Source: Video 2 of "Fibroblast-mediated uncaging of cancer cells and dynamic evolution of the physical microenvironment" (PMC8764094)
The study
The authors embed human MDA-MB-231 breast cancer cells in 3D collagen I gels (2 mg/mL), alone or mixed with primary normal human lung fibroblasts (NHLF). They film the cells and the gel to test how fibroblasts, and the matrix-degrading enzymes called matrix metalloproteinases, affect cancer cell behaviour and the surrounding matrix.

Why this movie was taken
It compares cancer cells in the two culture conditions side by side. Panel a (left): MDA-MB-231 alone. Panel b (right): MDA-MB-231 cultured with NHLF; the cell ratio is not given for this movie. The cancer cells carry Lifeact-GFP, which labels filamentous actin, shown here in white on black. The fibroblast channel is not shown, and neither is the collagen, so both are present but not displayed. No drug treatment is mentioned for either panel. Confocal time-lapse, from about 24 h to about 36 h after embedding; 134 frames, no printed clock, frame interval not stated. Scale bar 50 µm.

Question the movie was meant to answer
Do the shape, movement and arrangement of the cancer cells in the gel differ between culture alone and culture with fibroblasts, and if so, how?

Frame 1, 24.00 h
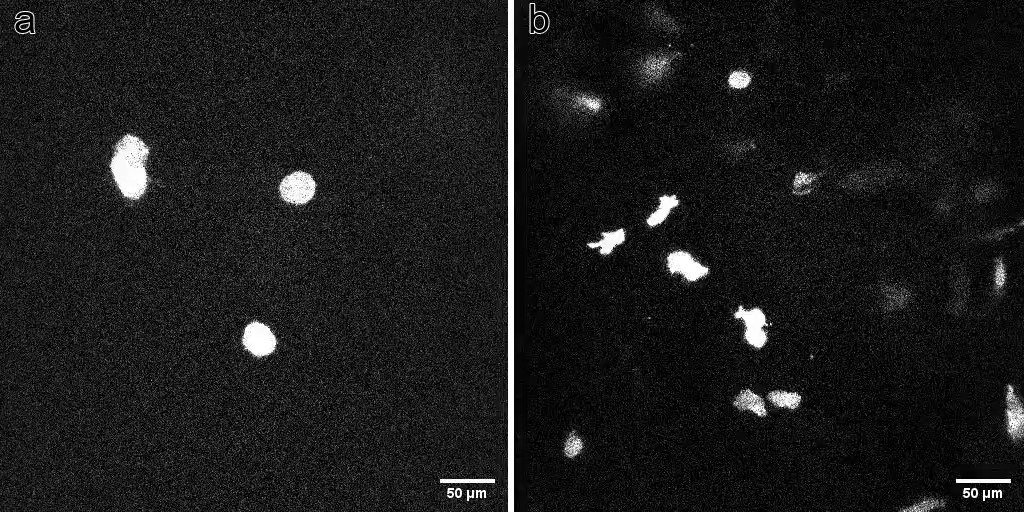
MDA-MB-231 cells are invasive, mesenchymal-like breast cancer cells, here suspended in a collagen I fibre network. To move, such a cell must polymerise actin into protrusions, grip fibres through integrins, pull with actomyosin, and squeeze its nucleus through pores or widen them with matrix metalloproteinases. Lung fibroblasts could help by secreting growth factors and proteases and by pulling and remodelling the collagen. The movie asks whether their presence changes cancer cell shape, movement and arrangement; neither fibroblasts nor collagen are displayed, so their part must be inferred.

One day after embedding, the two cultures already differ. Alone, the cancer cells remain rounded and smooth-edged, two isolated and two apparently touching or recently divided, with little sign of polarity; they have probably not gained much traction on the matrix. With fibroblasts, several cells are elongated or irregular and extend short, blunt or forked actin-rich protrusions, as expected of cells engaging and probing fibres, although at least one stays round. The signal is saturated, so stress fibres and cortex cannot be resolved. The faint, hazy shapes in co-culture are probably cancer cells out of focus, but fibroblast bleed-through is possible. One frame cannot show whether shape predicts migration, and more cells occupy the co-culture field, so crowding could also contribute.

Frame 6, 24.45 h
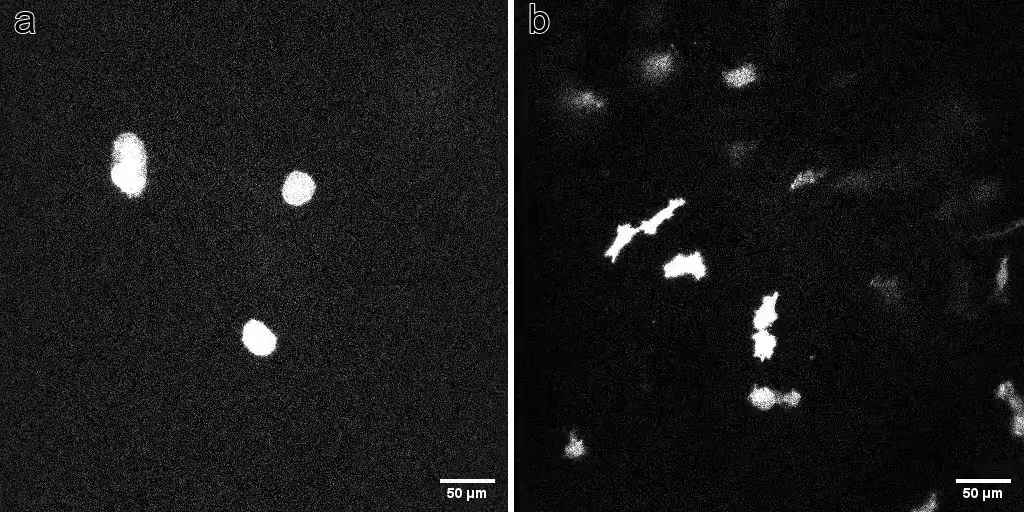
With fibroblasts, the cancer cells are remodelling their actin within minutes, extending some protrusions while withdrawing others. The forked cell loses its outward prongs, turns and lines up with its elongated neighbour until their tips meet. A collagen strand stretched between them could guide this, but the matrix is not shown. The central cell reshapes repeatedly yet barely advances, so protrusion alone is not migration; a cell also needs lasting grip and rear retraction.

The lobed mass below it narrows at a waist and resolves into two bodies, each with its own protrusions. The upper one withdraws its side arm and extends away from its partner, then both lie close again. These are probably two cells that were in contact; late division is also possible, since the waist was already there at the first frame and what came before is not shown. The dimmer pair below comes together, then stays joined by a thin bridge.

Alone, the cells stay smooth and in place, so their roundness persists, with little productive traction.

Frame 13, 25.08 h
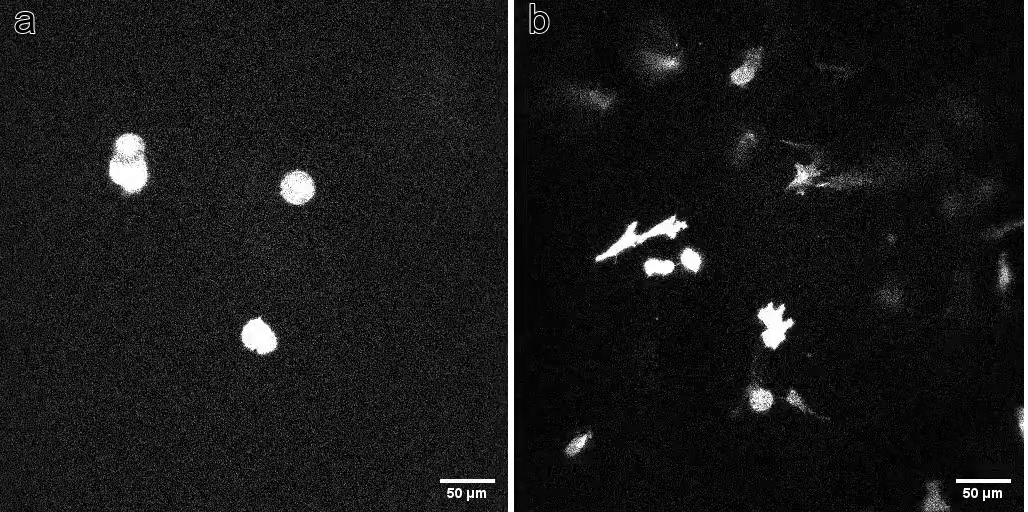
With fibroblasts, what looked like one central cell becomes two bodies. It lengthens, narrows at the middle and parts within about half an hour, leaving a fine thread between two smoother, rounder bodies of nearly equal size that together cover about the area of the original. Either two tightly apposed cells pulled apart, drawing out a membrane tether, or one cell finished dividing. The lack of rounding beforehand does not decide it: in collagen gels, more than a quarter of dividing MDA-MB-231 cells stay elongated through mitosis [PMC4872764]. Without a DNA label neither is excluded.

Its neighbours keep trading polarity. The lobed pair shortens, sends a pointed protrusion toward the dimmer pair, then withdraws it and spreads several blunt ones, with little net advance. In the aligned pair, the cells stay nearly tip to tip while one extends a long outward tip and the other forks, probably pulling against fibre anchorage. In the dimmer pair, the bridge fades as one cell rounds and the other grows a tapered process.

Alone, the touching cells develop a deeper waist and the lower single cell raises a tiny point, but none elongates or travels.

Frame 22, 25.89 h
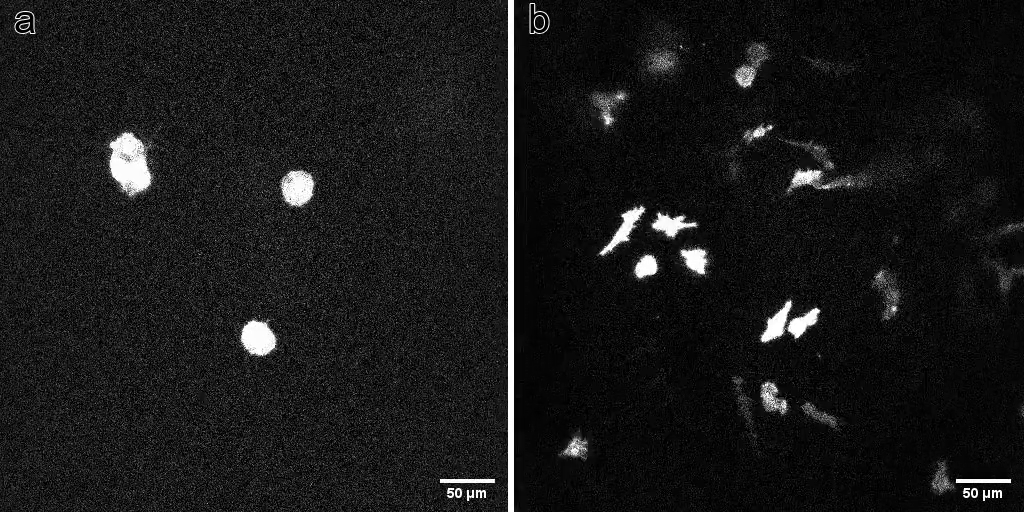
With fibroblasts, the cancer cells part from one another and several take up separate polarities. The lobed mass spreads arms in several directions, opens into a V, then resolves into two spindle-shaped cells lying side by side. This strengthens the reading of two cells in contact. Most arms are lost as each cell settles on one long axis, probably as better-anchored protrusions win out. Their shared slant, close to that of the elongated cell further up, could reflect common collagen alignment or mutual guidance, but the matrix is not shown.

The aligned pair loses tip contact, touches again, then parts, so its contact is transient; one partner stays elongated while the other becomes star-shaped. The thread between the two central bodies disappears and their gap widens; one sprouts blunt protrusions while the other stays compact. The round dim cell below also becomes irregular.

Alone, the upper touching cell develops small surface bumps and faint, fine spikes, so its cortex is active, yet no cell elongates or travels.

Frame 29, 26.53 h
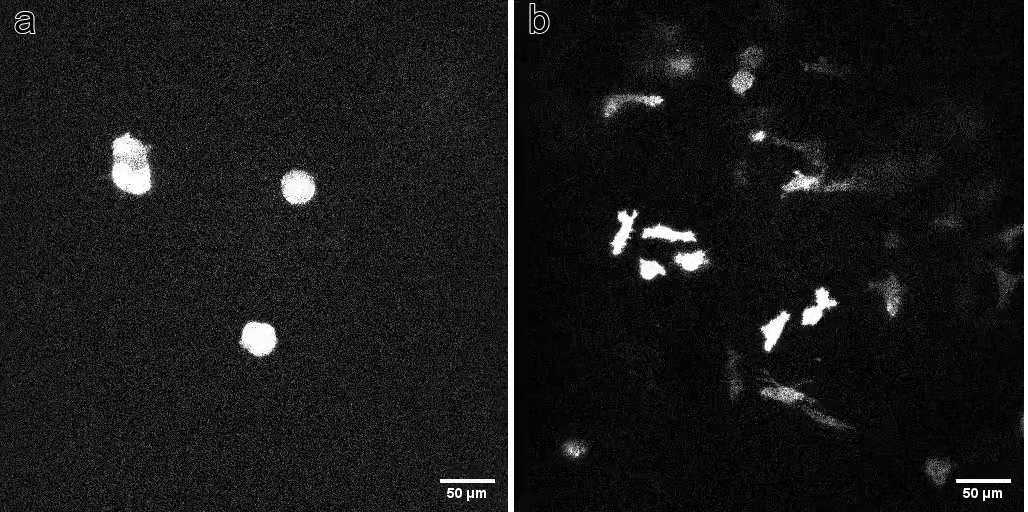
With fibroblasts, the cancer cells repeatedly shorten and re-extend, and one pair now gains separation as well as changing shape. The two side-by-side spindles contract and come almost into contact, then elongate again along their shared slant and slide apart in opposite directions by roughly a cell width. Opposite migration along a common fibre track could do this, as could contact repulsion, which is known in other mesenchymal cells.

In the former aligned pair, the elongated cell retracts its long tail and forks at the other end with little net advance, probably because rear release was not matched by a forward pull. Its star-shaped partner consolidates into a rod. The two central bodies stay separate and sprout short protrusions.

A dimmer cell near the top stretches into a bent process with an actin-rich tip, and one below the spindles lengthens with fine, filopodia-like spikes. Another, near the lower edge, rounds up, so elongation is reversible.

Alone, the cells show only small bumps and corners, without elongating or travelling.

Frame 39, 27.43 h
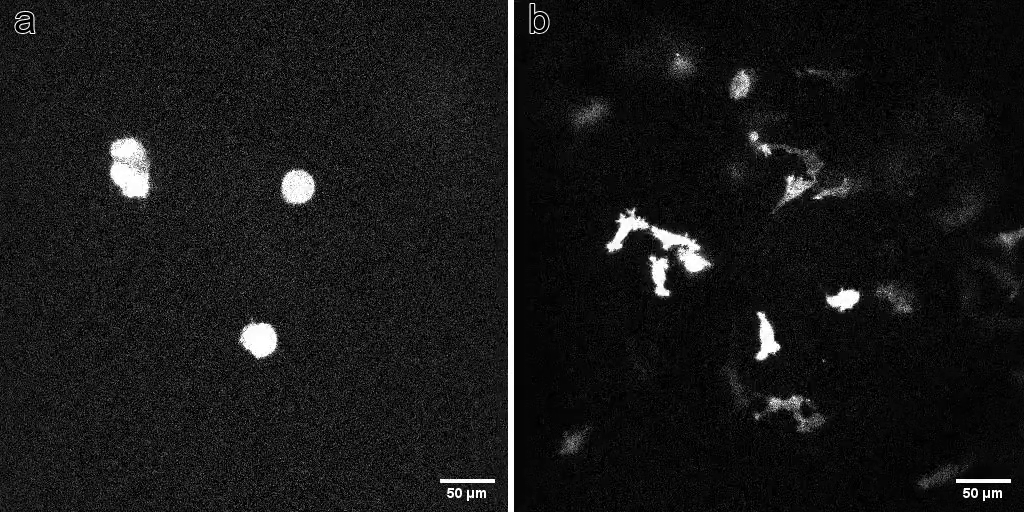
With fibroblasts, one cancer cell now turns competing protrusions into a net step. The outer of the two former spindles splits its front into a V, withdraws one arm, stretches along the other toward a dimmer neighbour, then shortens with its body about 25 µm further on; as its old partner also shifts a little the other way, their separation grows by about 35 µm. Probably the surviving arm held its anchorage while the rear let go. The partner rounds briefly and re-extends with its broad end switched to the opposite pole, so its polarity reverses with little travel.

The rod and the elongated cell touch intermittently, then form a chain with the compact central cell. Because the contacts keep reforming, contact repulsion, if present, does not permanently disperse them. The other central cell elongates.

The bent cell near the top shortens and blurs, perhaps leaving the focal plane; the cell near the lower edge elongates again, while the one below the spindles withdraws its long process.

Alone, the touching cells become more lobed, probably through cortical contractility, but no cell elongates or travels.

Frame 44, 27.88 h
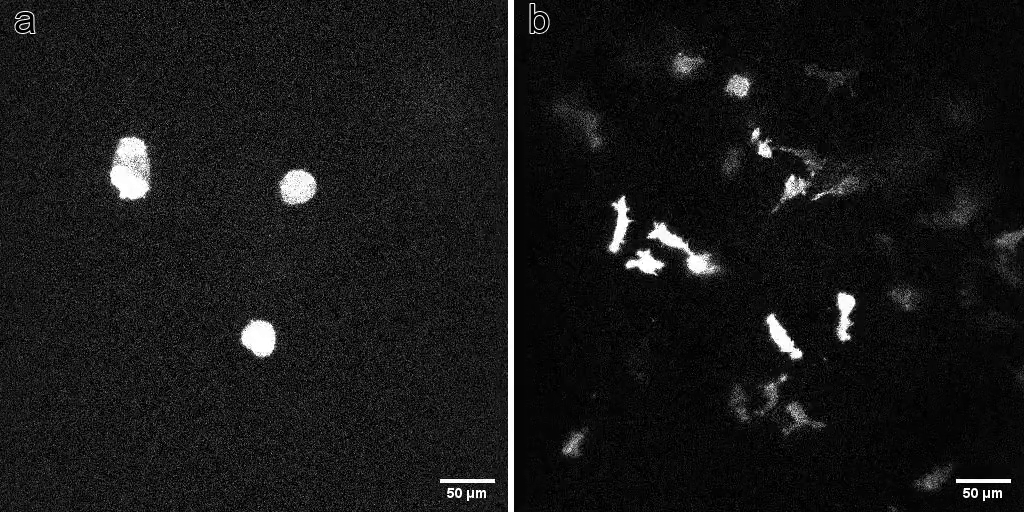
With fibroblasts, the cancer cells choose new axes of polarity within about half an hour, showing that their orientation is not locked in. The outer former spindle pulls in, puts out four short prongs, then keeps one and becomes a club-shaped cell nearly perpendicular to its old axis. Its partner contracts to a compact body, then re-elongates on a new slant about 15 µm nearer to it. Competing protrusions probably sample several fibres until one holds; the renewed approach argues against lasting contact repulsion.

The chain breaks almost at once as its elongated end cell withdraws its side arm and straightens. The rod swings round but stays against the compact central cell. The other central cell tilts and stretches, then shortens into a star, so its extension yields little travel. Below, the joined dim cells separate into distinct bodies.

Alone, the touching cells smooth out their notches, leaving a dimmer zone between bright ends, so the earlier lobing was transient. No cell elongates or travels.

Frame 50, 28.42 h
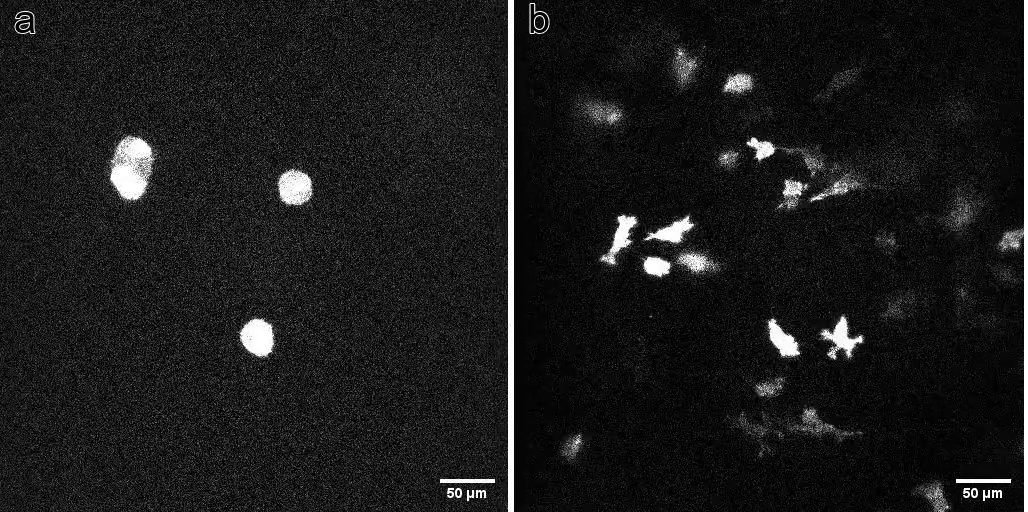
With fibroblasts, the cancer cells form contacts and release them within about 20 minutes, so their adhesion to one another stays weak. The star-shaped central cell reaches the foot of the elongated end cell, lies against it in an L, then lets go and contracts to a smooth oval. Failed anchorage or a contact response could explain this recoil. The rod peels off the compact central cell, briefly trailing a thin process, then swings to the opposite slant with a ragged broad end and a tapered tail. The compact cell dims and blurs, probably shifting in depth.

The club-shaped outer cell takes another net step of about 15–20 µm: its narrow end sprouts prongs while its rounded end draws in. It then becomes a multi-armed star, so advance gives way to renewed probing. Its partner shortens, forks, re-elongates and shortens again almost in place.

Alone, the lower cell raises a small, short-lived spike and the touching pair keeps its outline; neither travels, so cortical actin activity again fails to become lasting polarity.

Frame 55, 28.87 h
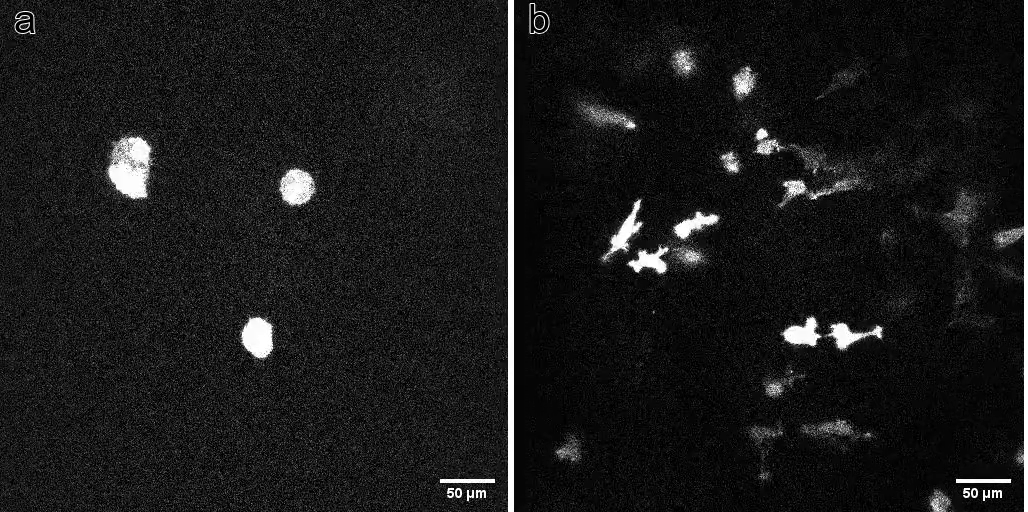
With fibroblasts, one cancer cell couples front extension to tail release, while its neighbours mainly exchange protrusions. The rod withdraws its tapered tail, pushes a blunt arm out the opposite end and gathers behind it, ending about 20 µm further from the elongated cell. Its surviving front probably held while actomyosin pulled in the rear.

The smooth oval cell sprouts and withdraws arms until it is multi-pronged again, so its recoil was temporary and left it able to probe. The elongated cell sharpens into a spindle with little travel.

The multi-armed outer cell collapses its arms onto one axis. Its partner rounds, realigns and closes in by about 15–20 µm until an inner prong nearly bridges the gap. The outer cell then shortens that prong and extends a forked process away, perhaps repolarising after contact, though a shared fibre could also align them.

Alone, the touching cells and lower cell change contour slightly, but none elongates or travels.

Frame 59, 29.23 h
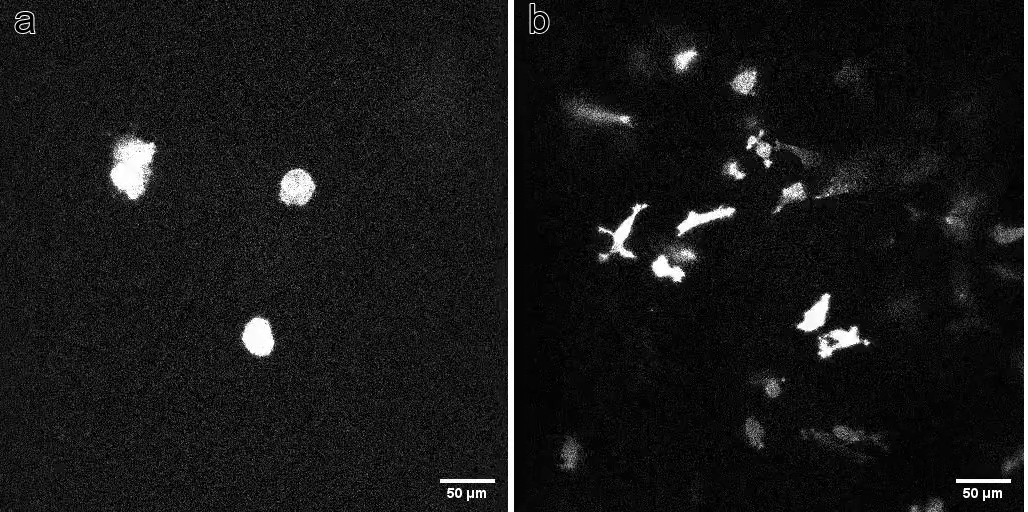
With fibroblasts, two cancer cells complete a contact and then reorient rather than disperse. The outer cell and its partner touch, then part within minutes. The partner swings to a steep new axis and shifts about 20–25 µm, while the outer cell withdraws its long outward process and spreads branched arms, leaving a gap within its actin outline. Loss of that process weakens my suggestion that it was repolarising away from contact; the partner's turn still fits a contact response, but fibre guidance or tension is also possible.

The multi-pronged cell collapses to a compact, two-lobed body and moves about 15–20 µm away from the elongated cell, so advance does not require a stable spindle shape. The rod lengthens almost in place, whereas the elongated cell splits its lower end into several arms, probably sampling new anchorage.

Alone, the touching cells roughen and become lobed again, but no cell elongates or travels.

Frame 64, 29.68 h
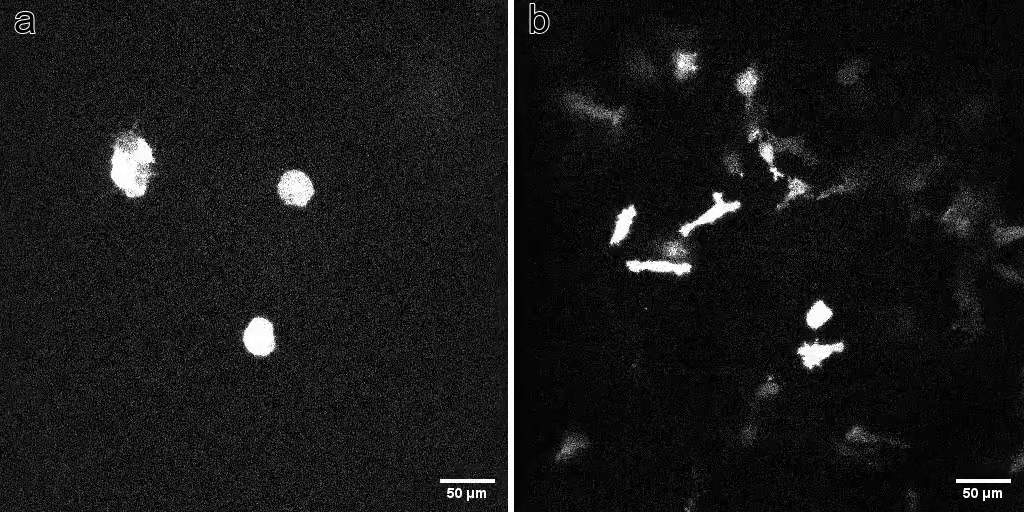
With fibroblasts, one cancer cell repeats an earlier contact but keeps its shape on release. The compact two-lobed cell roughly doubles in length into a straight bar, reaching back toward the elongated cell. Their ends meet in an L for about ten minutes and then part. After its last contact there it collapsed to an oval; now it stays extended, so detachment need not trigger recoil, perhaps because its grip on the matrix holds. The elongated cell withdraws its arms around this contact and shortens to a smooth spindle. The rod mainly forks its outer end in place, probably probing.

The outer cell's gap opens between its arms and then closes, so it was probably space between protrusions rather than a vacuole. The cell then gathers itself about 20–25 µm inward, beneath its rounding partner. In the upper group, a dim cell extends a process to its neighbour.

Alone, the touching cells roughen at the edge and shift in brightness, but no cell elongates or travels.

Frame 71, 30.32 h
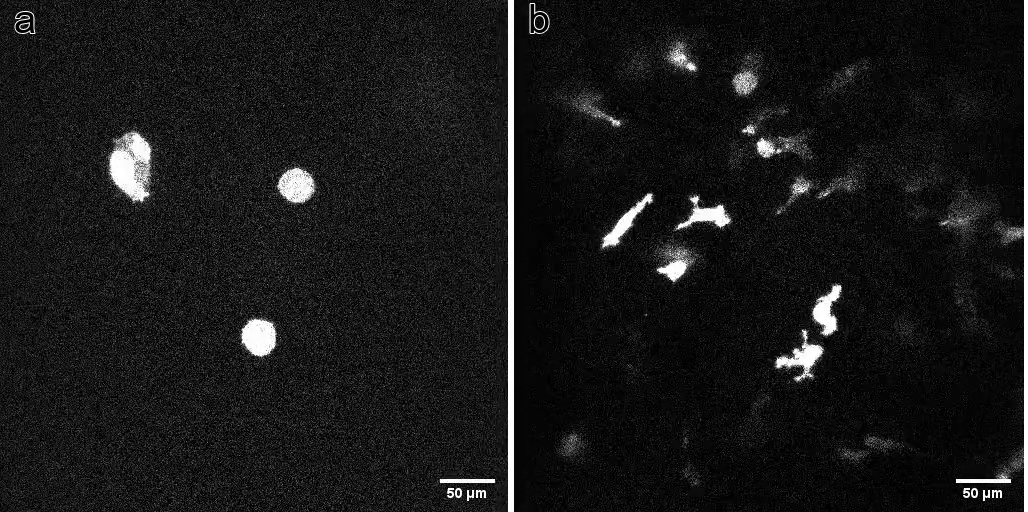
With fibroblasts, the cancer cells swap shapes more than they travel. The bar-shaped cell kept its length after leaving its neighbour, but within about five minutes it pulls in the end that had reached toward that cell, halving its length, and it then stays compact. My suggestion that detachment need not trigger recoil therefore weakens: the recoil was delayed, probably until that grip gave way under actomyosin tension. The elongated cell lengthens again by roughly half along its old axis, perhaps held to one fibre track. The rod withdraws its outer fork and, after a spindle stage, branches at the inner end, so its probing changes pole with little travel.

The rounded partner becomes a spindle pointing away from the outer cell, nearly touches it, then draws off and bends. The outer cell drops its blunt arm and sprays thin, branched ones, mostly on the opposite side. In the upper group, the dim cell withdraws the process to its neighbour.

Alone, the touching cells show one large and one smaller bright body with dimmer material above and alongside, so this is probably a cluster of at least three cells that shift against one another, perhaps partly in depth. The cluster as a whole, like the single cells, neither elongates nor travels.

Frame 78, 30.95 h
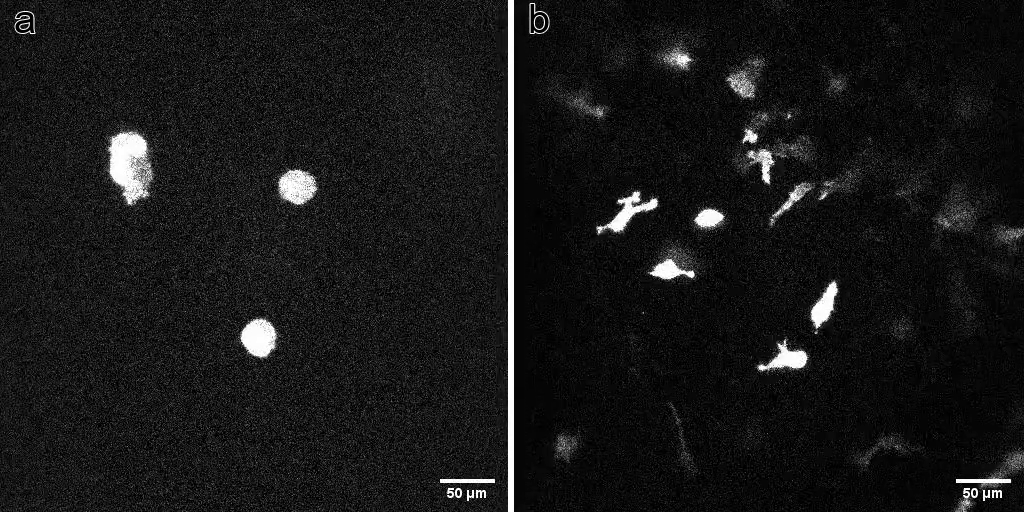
With fibroblasts, the outer cell and its partner renew contact, this time through one slender arm. The outer cell consolidates its branches into a few long arms, and one reaches the partner for about ten minutes. It then withdraws its lowest arm and rounds its body, while the inner link thins, briefly re-forms and parts. It ends with a tapered process pointing away and its partner as a smooth spindle. Contact-induced repolarisation could explain this, but that process grew from a side arm already present, so the contact need not have set its direction.

The elongated cell shortens by about a third, then forks at its inner end and regains its length along nearly the same axis, consistent with a persistent fibre track. The rod absorbs its arms and contracts to an oval in place. The bar-shaped cell extends an outer process, becomes bipolar, then drops that process and keeps the opposite one, probably because its first grip failed. In the upper group, one rounded cell sends a blunt process down toward the brighter cells and becomes T-shaped.

Alone, the clustered cells redistribute brightness and a single cell raises one fleeting bump; none elongates or travels.

